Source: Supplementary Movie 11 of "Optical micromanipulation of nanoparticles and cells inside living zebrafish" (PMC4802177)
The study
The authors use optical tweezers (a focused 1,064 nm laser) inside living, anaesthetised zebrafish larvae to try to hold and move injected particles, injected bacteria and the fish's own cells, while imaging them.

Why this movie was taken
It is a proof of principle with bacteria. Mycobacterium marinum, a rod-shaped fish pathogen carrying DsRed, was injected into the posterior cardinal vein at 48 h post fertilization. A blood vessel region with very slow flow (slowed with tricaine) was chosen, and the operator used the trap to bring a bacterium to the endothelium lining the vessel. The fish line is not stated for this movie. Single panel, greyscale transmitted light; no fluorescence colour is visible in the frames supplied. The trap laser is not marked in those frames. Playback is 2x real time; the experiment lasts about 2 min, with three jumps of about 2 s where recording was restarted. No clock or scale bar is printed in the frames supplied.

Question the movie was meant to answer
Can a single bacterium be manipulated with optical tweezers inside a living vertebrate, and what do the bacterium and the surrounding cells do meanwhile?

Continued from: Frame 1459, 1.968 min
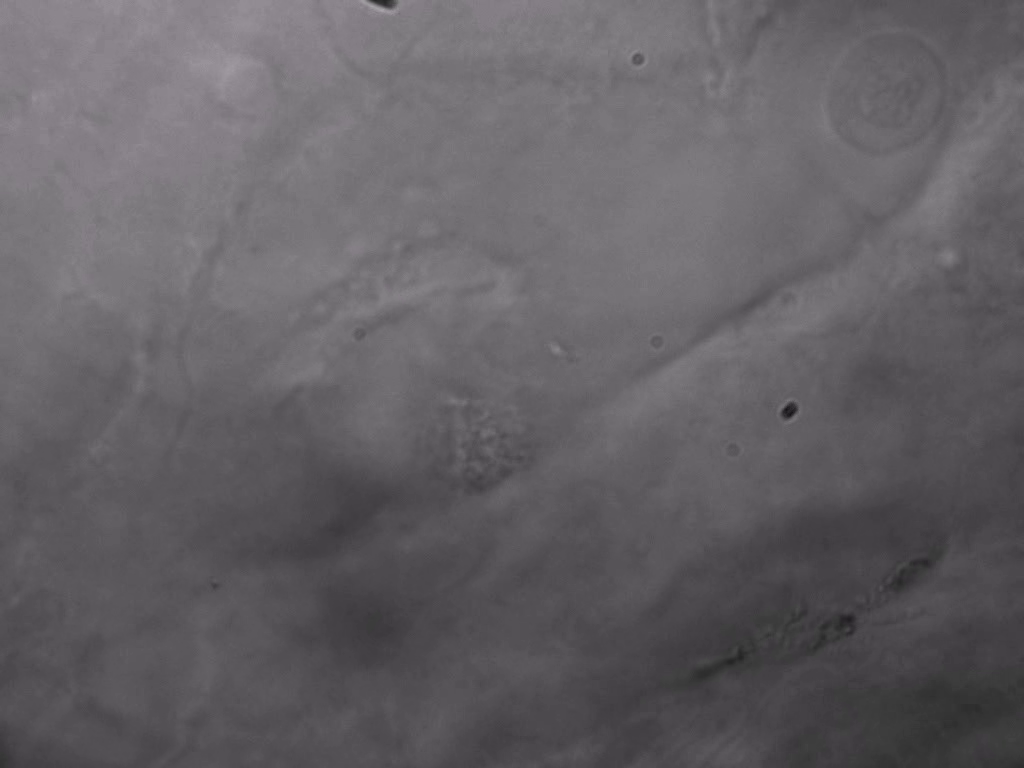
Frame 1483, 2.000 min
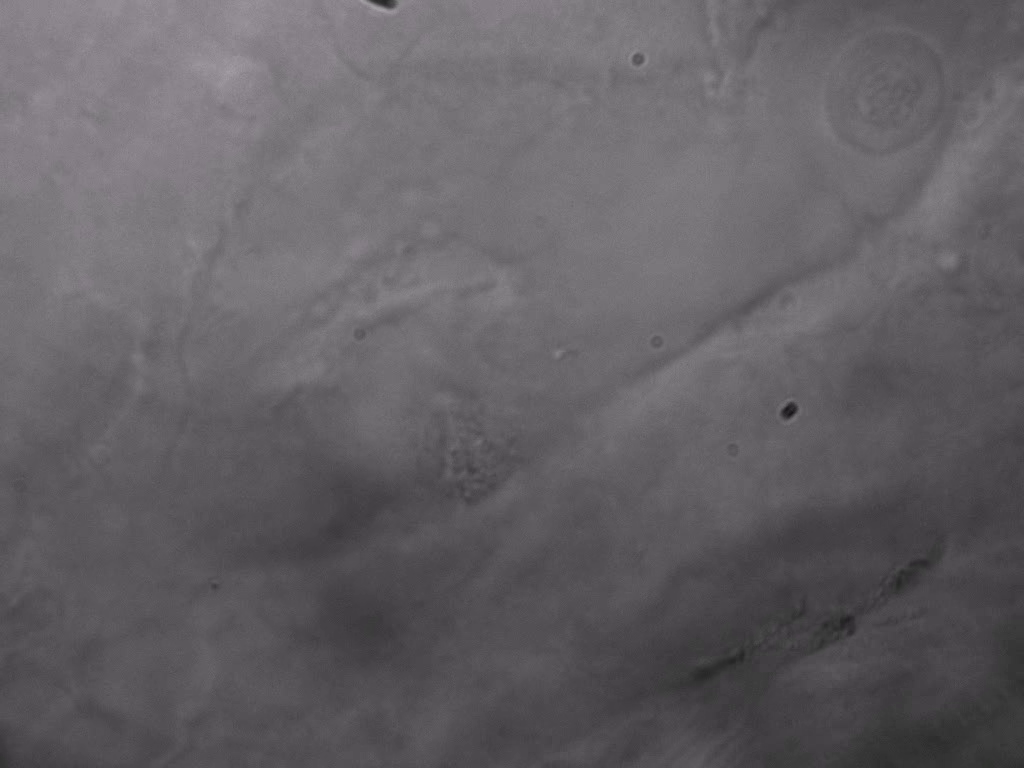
The granular cell keeps crawling away from the bacterium as the recording nears its end. Over about 2 s its compact granule mass shifts by about 0.1 red-cell diameter, very roughly 0.5 µm/s at the assumed size, while the nearly motionless red cell again argues against shared flow. The gap to the bacterium widens, so their encounter ended without visible uptake. Whether the cell is now inside the vessel remains unresolved.

The bacterium is loosely suspended: it shortens to a bright spot, shifts by about 0.2 diameter, then swings back elongated with almost no net displacement. Thermal tumbling, in a weak trap or after release, fits better than firm adhesion. The endothelium forms no visible cup.

Together, the earlier selective transport and repeated departures support steering of a single bacterium in a living vessel. They do not show durable attachment or infection, and two minutes cannot exclude a later response.

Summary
In this zebrafish vein, a thin endothelium separates slow blood from tissue, and weak currents and thermal motion keep red cells and rods turning. By 0.073 min, a likely *M. marinum* had changed from a side-on rod to an end-on dot, as rods do in a single trap (PMC6911073). It was moved across the lumen, reaching the spindle tip by 0.154 min and the opposite wall by 0.275 min. From then to 1.462 min it was pressed to the endothelium again and again and left each time, with no visible tether or cup. Another rod, about twice as long and apparently untrapped, tumbled and drifted.

A granular cell, probably a leukocyte, crawled along the far side of that wall from about 0.615 min, repeatedly pouring its granules into new lobes. Between about 1.63 and 1.968 min it sent out a protrusion beside the bacterium and squeezed forward, ending apparently on the luminal side. The bacterium was brought to this protrusion at least three times and withdrawn; the cell passed it without visible uptake. From about 1.92 min the bacterium tumbled loosely. Three probable recording gaps, at 0.615, 1.077 and 1.466 min, hide some motion.

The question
Largely yes for steering: the dot moves, stops, holds and reverses while nearby cells and the untrapped rod do not follow (0.073–0.275, 0.615–1.022 and 1.287–1.462 min). The trap is unmarked and DsRed is not visible, but the short rod can be followed from the first steps to the end, apart from the three gaps. Wall contact is unproven in depth, and no durable adhesion is shown: at the end the bacterium turns freely. The endothelium made no clear response; the folds from about 1.63 min more likely belonged to the granular cell. That cell moved and reshaped nearby, but neither pursuit nor uptake was seen.

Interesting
1. The granular cell may have crossed the endothelium (1.63–2.000 min). Its lobe, waist and tapering tail suggest squeezing through a gap. I am fairly confident it is crawling, but only moderately confident it crossed. Leukocytes in other larvae also travel along the outer surface of vessels (PMC7604347). Fast 3D imaging of leukocyte and endothelial reporters would test this.

2. The granular cell covered roughly four red-cell diameters between 0.522 and 2.000 min, about 0.4–0.5 µm/s if a diameter is 10 µm. That is about four times the wandering speed of neutrophils in uninjured larvae, about 6 µm per minute (PMC8453019). The bacterium, laser heating or injection injury might contribute. I have low confidence in any cause. Compare trap off, trap without bacteria, trapped beads and uninjected fish.

3. Flow was local and reversible. The red cell below the spindle drifted about one diameter toward the bacterium by 1.073 min, then moved back near 1.287 min. Pressure changes or release from the wall could explain this. The reversal is fairly certain, its cause is not. Tracer beads imaged alongside the heartbeat would separate these explanations.

